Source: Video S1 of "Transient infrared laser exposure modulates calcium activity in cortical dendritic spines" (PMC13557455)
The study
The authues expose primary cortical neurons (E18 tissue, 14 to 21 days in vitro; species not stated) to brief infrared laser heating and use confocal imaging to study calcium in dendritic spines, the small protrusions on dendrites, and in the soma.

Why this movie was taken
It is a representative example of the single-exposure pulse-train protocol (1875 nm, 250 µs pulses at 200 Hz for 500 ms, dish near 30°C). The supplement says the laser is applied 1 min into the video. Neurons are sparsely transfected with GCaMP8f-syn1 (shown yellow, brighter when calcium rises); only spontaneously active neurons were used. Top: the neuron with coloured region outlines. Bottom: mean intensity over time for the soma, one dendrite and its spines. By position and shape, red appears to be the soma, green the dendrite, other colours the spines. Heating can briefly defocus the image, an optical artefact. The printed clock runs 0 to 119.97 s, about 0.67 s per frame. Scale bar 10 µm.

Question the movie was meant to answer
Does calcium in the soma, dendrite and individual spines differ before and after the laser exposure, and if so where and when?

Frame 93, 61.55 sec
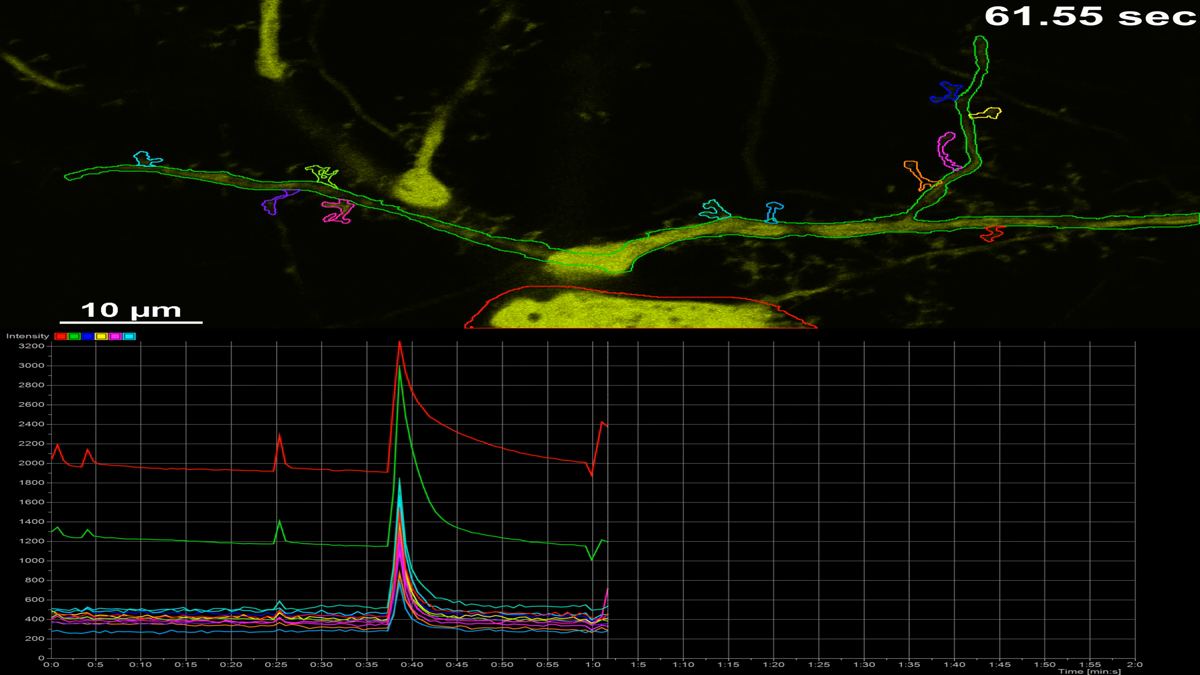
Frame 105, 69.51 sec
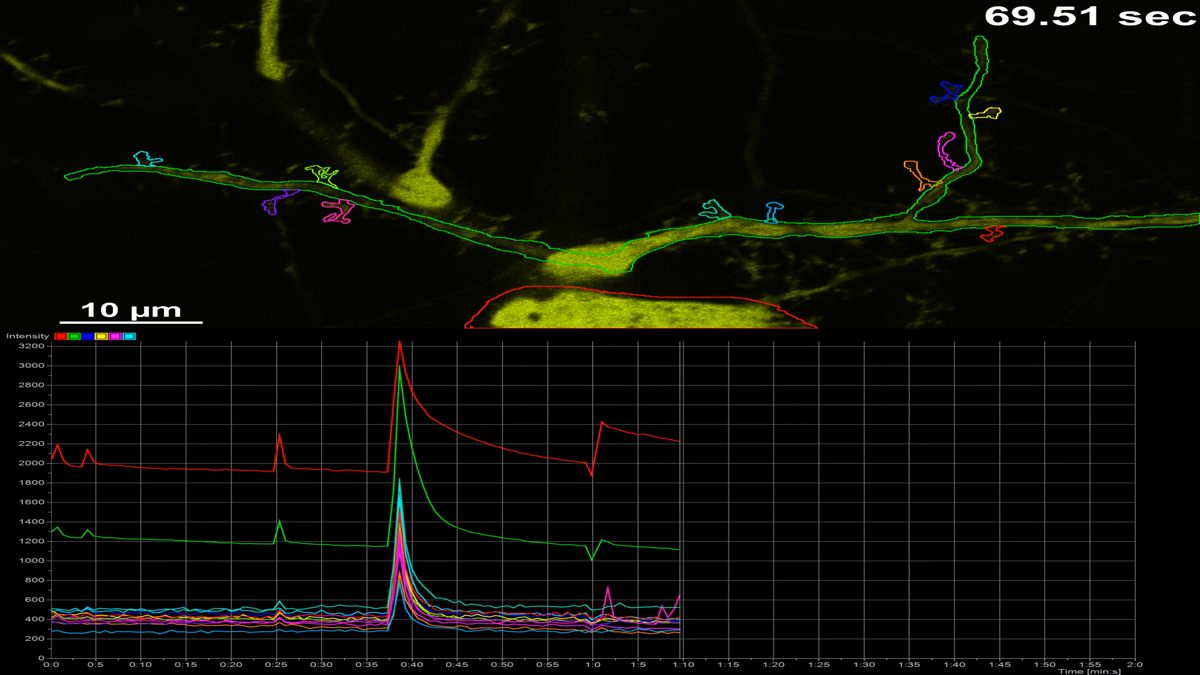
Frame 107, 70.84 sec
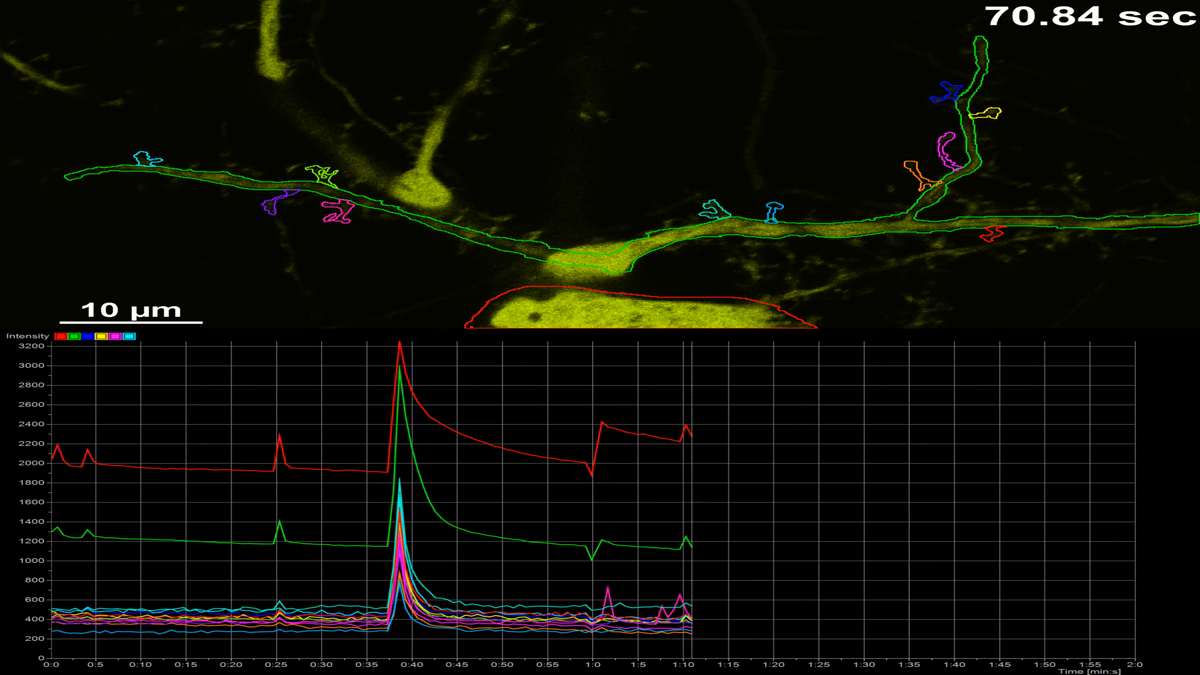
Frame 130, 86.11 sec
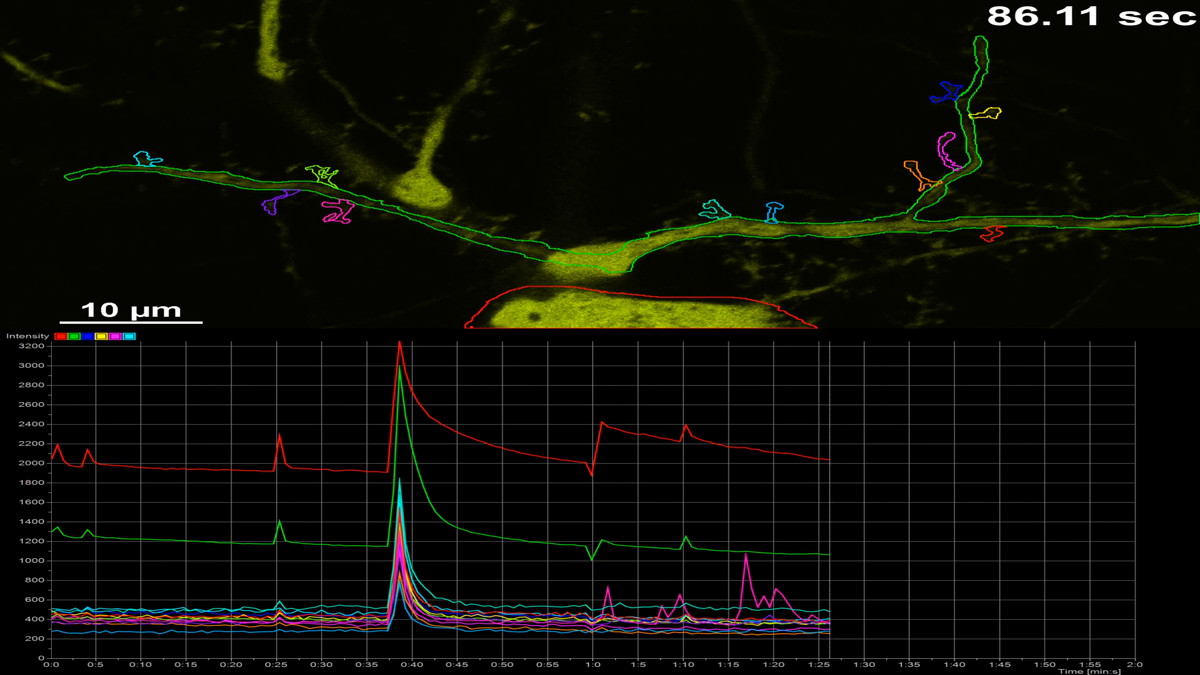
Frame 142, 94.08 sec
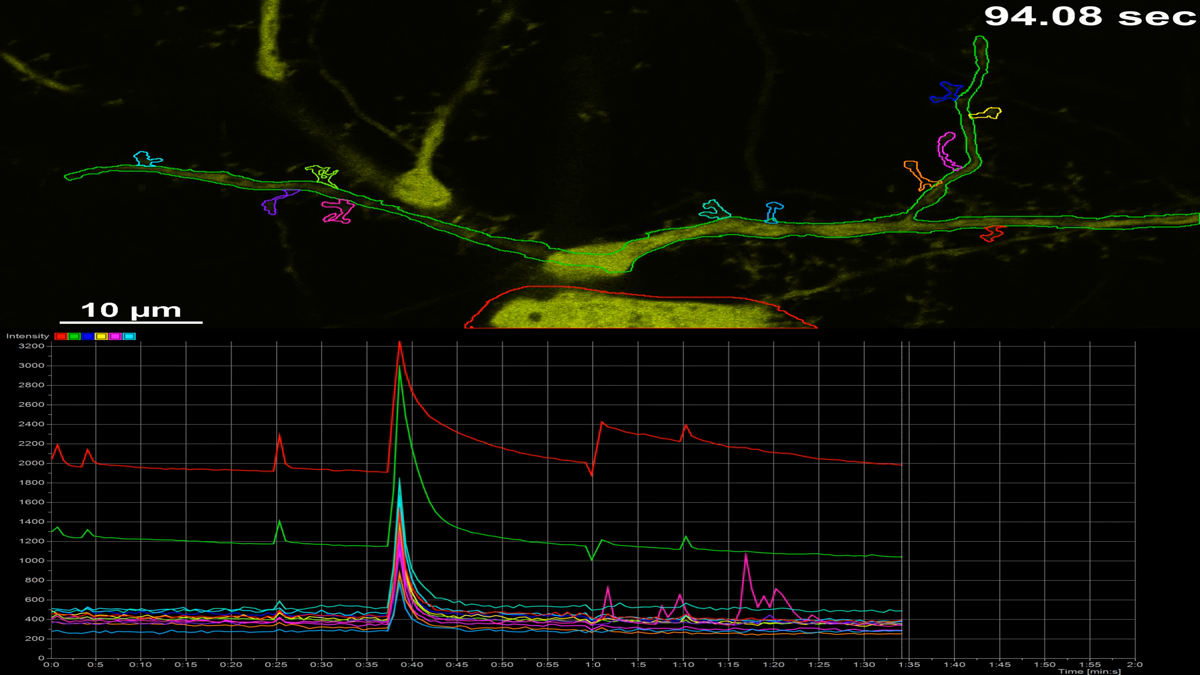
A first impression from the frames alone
Long calcium-like elevation confined to the thick compartments after the laser. Seen: soma signal is about 2,005 before the pulses and about 2,430 at 60.88 s, then falls over tens of seconds to 1,870. The dendrite base rises by almost a fifth, but thin dendrite and most spines do not stay raised. This is the reverse of the burst, where spines and thin dendrite rose proportionally most. The soma pattern looks nearly normal within about 2 s, so lasting defocus explains it poorly. Inference: the source is probably not ordinary spiking, which also fills thin dendrite. Release from stores, which are abundant in soma and proximal dendrite, or slowed extrusion there, would fit; thin compartments could also have cleared faster before sampling resumed.

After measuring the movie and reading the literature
Laser raises calcium lastingly in cell body
In one neuron, half a second of infrared heating left the cell body and adjoining thick dendrite pieces brighter for tens of seconds while thinner dendrites did not stay bright, although two other thin fibres lit up and one thick dendrite did not.

The tests that would name the source of this signal cannot be run on this movie, so cause is left open. What can be checked is whether the brightening is real and where it sits, in one neuron.

In the first frame after the laser the soma is up 23% and the swollen dendrite base 19%, and both subside over tens of seconds. Of 15 regions measured, four are still raised a few seconds later: soma, base, a thick stump and the neck next to the base. Eleven are slightly below their pre-laser level. Outside the soma, 26 of 33 of the thickest tiles are raised against 4 of 60 of the thinnest.

Two controls say most thin dendrite could have shown a rise. A spontaneous event at 25 s, similar in size, fills soma and nearly all dendrite alike and leaves the soma within a frame. And when the soma sat at the same level on the tail of the earlier burst, all 15 regions were still positive. An ordinary spike at the laser is thus a poor explanation, as is drift or lasting blur. A field-wide dimming of about 10% could still hide small rises.

Several results go against the first reader. Two thin smooth fibres outside the outlines brighten several-fold, so the response is not confined to thick structures. One thick dendrite and the thick trunk lose their small rise within two frames, so thickness is not a strict rule; distance from the soma is only partly separable. The reversal of the burst pattern is unsafe, because soma and trunk were at the display ceiling then. Defocus corrupts thin readings for about a second.

Decay is slower than after the burst in soma (12-17 against 6-7 s to halve) and base, but not securely in the stump. Slow clearance in large compartments, release from stores or slowed extrusion would all fit. The same laboratory reports a basal somatic rise that survives calcium-free medium, which favours stores without testing them here.

The one other movie, with five exposures, repeats the large slow soma rise, while thin dendrite shows brief transients; its other thick dendrite is not steadily raised.

The core is already published: the source paper gives somata up 13% and their spines up 0.6% under this protocol, and the movie's graph plots the step. Its main figures could not be opened. What remains is the fall-off along the shaft, the decay and the thin fibres: a modest extension of a known response.

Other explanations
1. Defocus or refractive change as main cause (8%). For: dip at 59.75 s, thin structures down to -33% at frame 92. Against: image shift at most 0.05 px, sharpness nearly unchanged, decay over tens of seconds whereas the paper models heat relaxing between exposures 5 s apart.
2. Ordinary spike or burst at the laser, thin parts cleared before sampling resumed (12%). For: 1.13 s gap; small events fall to a few percent in one frame. Against: they leave the soma as fast, and the burst left thin parts positive at the matched soma level.
3. Slowed extrusion in the soma (25% as contributor). For: soma and base halve about 2-3 times more slowly after the laser. Against: slow release or entry gives the same curve; not secure in the stump at 420 px.
4. Entry through heated or perturbed membrane (40% as contributor). For: spine events need external calcium in this paper. Against: surface entry alone should favour thin dendrite (established knowledge).
5. Leftover burst tail (rejected as sole cause): +5% in soma before the laser.
6. Distance from the soma instead of thickness (25%). For: the failing thick pieces lie away from the soma in the image. Against: partial correlation 0.52 for thickness, -0.23 for distance; true path lengths are unknown.

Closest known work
PMC13557455 (source, opened): same soma-up, spines-flat contrast; lacks shaft and decay. PMC13481085 (nearest other paper, opened in passages): same laboratory, cortical neurons, 1470 nm, slow basal somatic rise surviving calcium-free medium, assigned partly to stores; soma only, different dye, wavelength and spot. PMC9795003 (opened in passages): smaller dendritic calcium and caffeine release; no laser. PMC9393153 (opened in passages): laser-heat calcium in sensory-neuron somata; no dendrites. PMC4107854, PMC11125280, PMC8105372 (abstract openings only). PMC6139448 and PMC5381754: tried, not in the open collection.
Left as new: the fall-off from soma and base into the shaft, the decay slower than a burst tail in soma and base, and the thin fibres, in one neuron.

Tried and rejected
Drift and lasting blur. Leftover burst tail. Display ceiling as cause of the laser step: frame 92 is below it, but it spoils the burst comparison. Decay time from a single baseline (18 against 7 s) was replaced by a range over three baselines. A first half-decay script gave no usable post-laser times and one run failed on memory. Tile p values not used. Axon identity is inferred from smooth shape only.

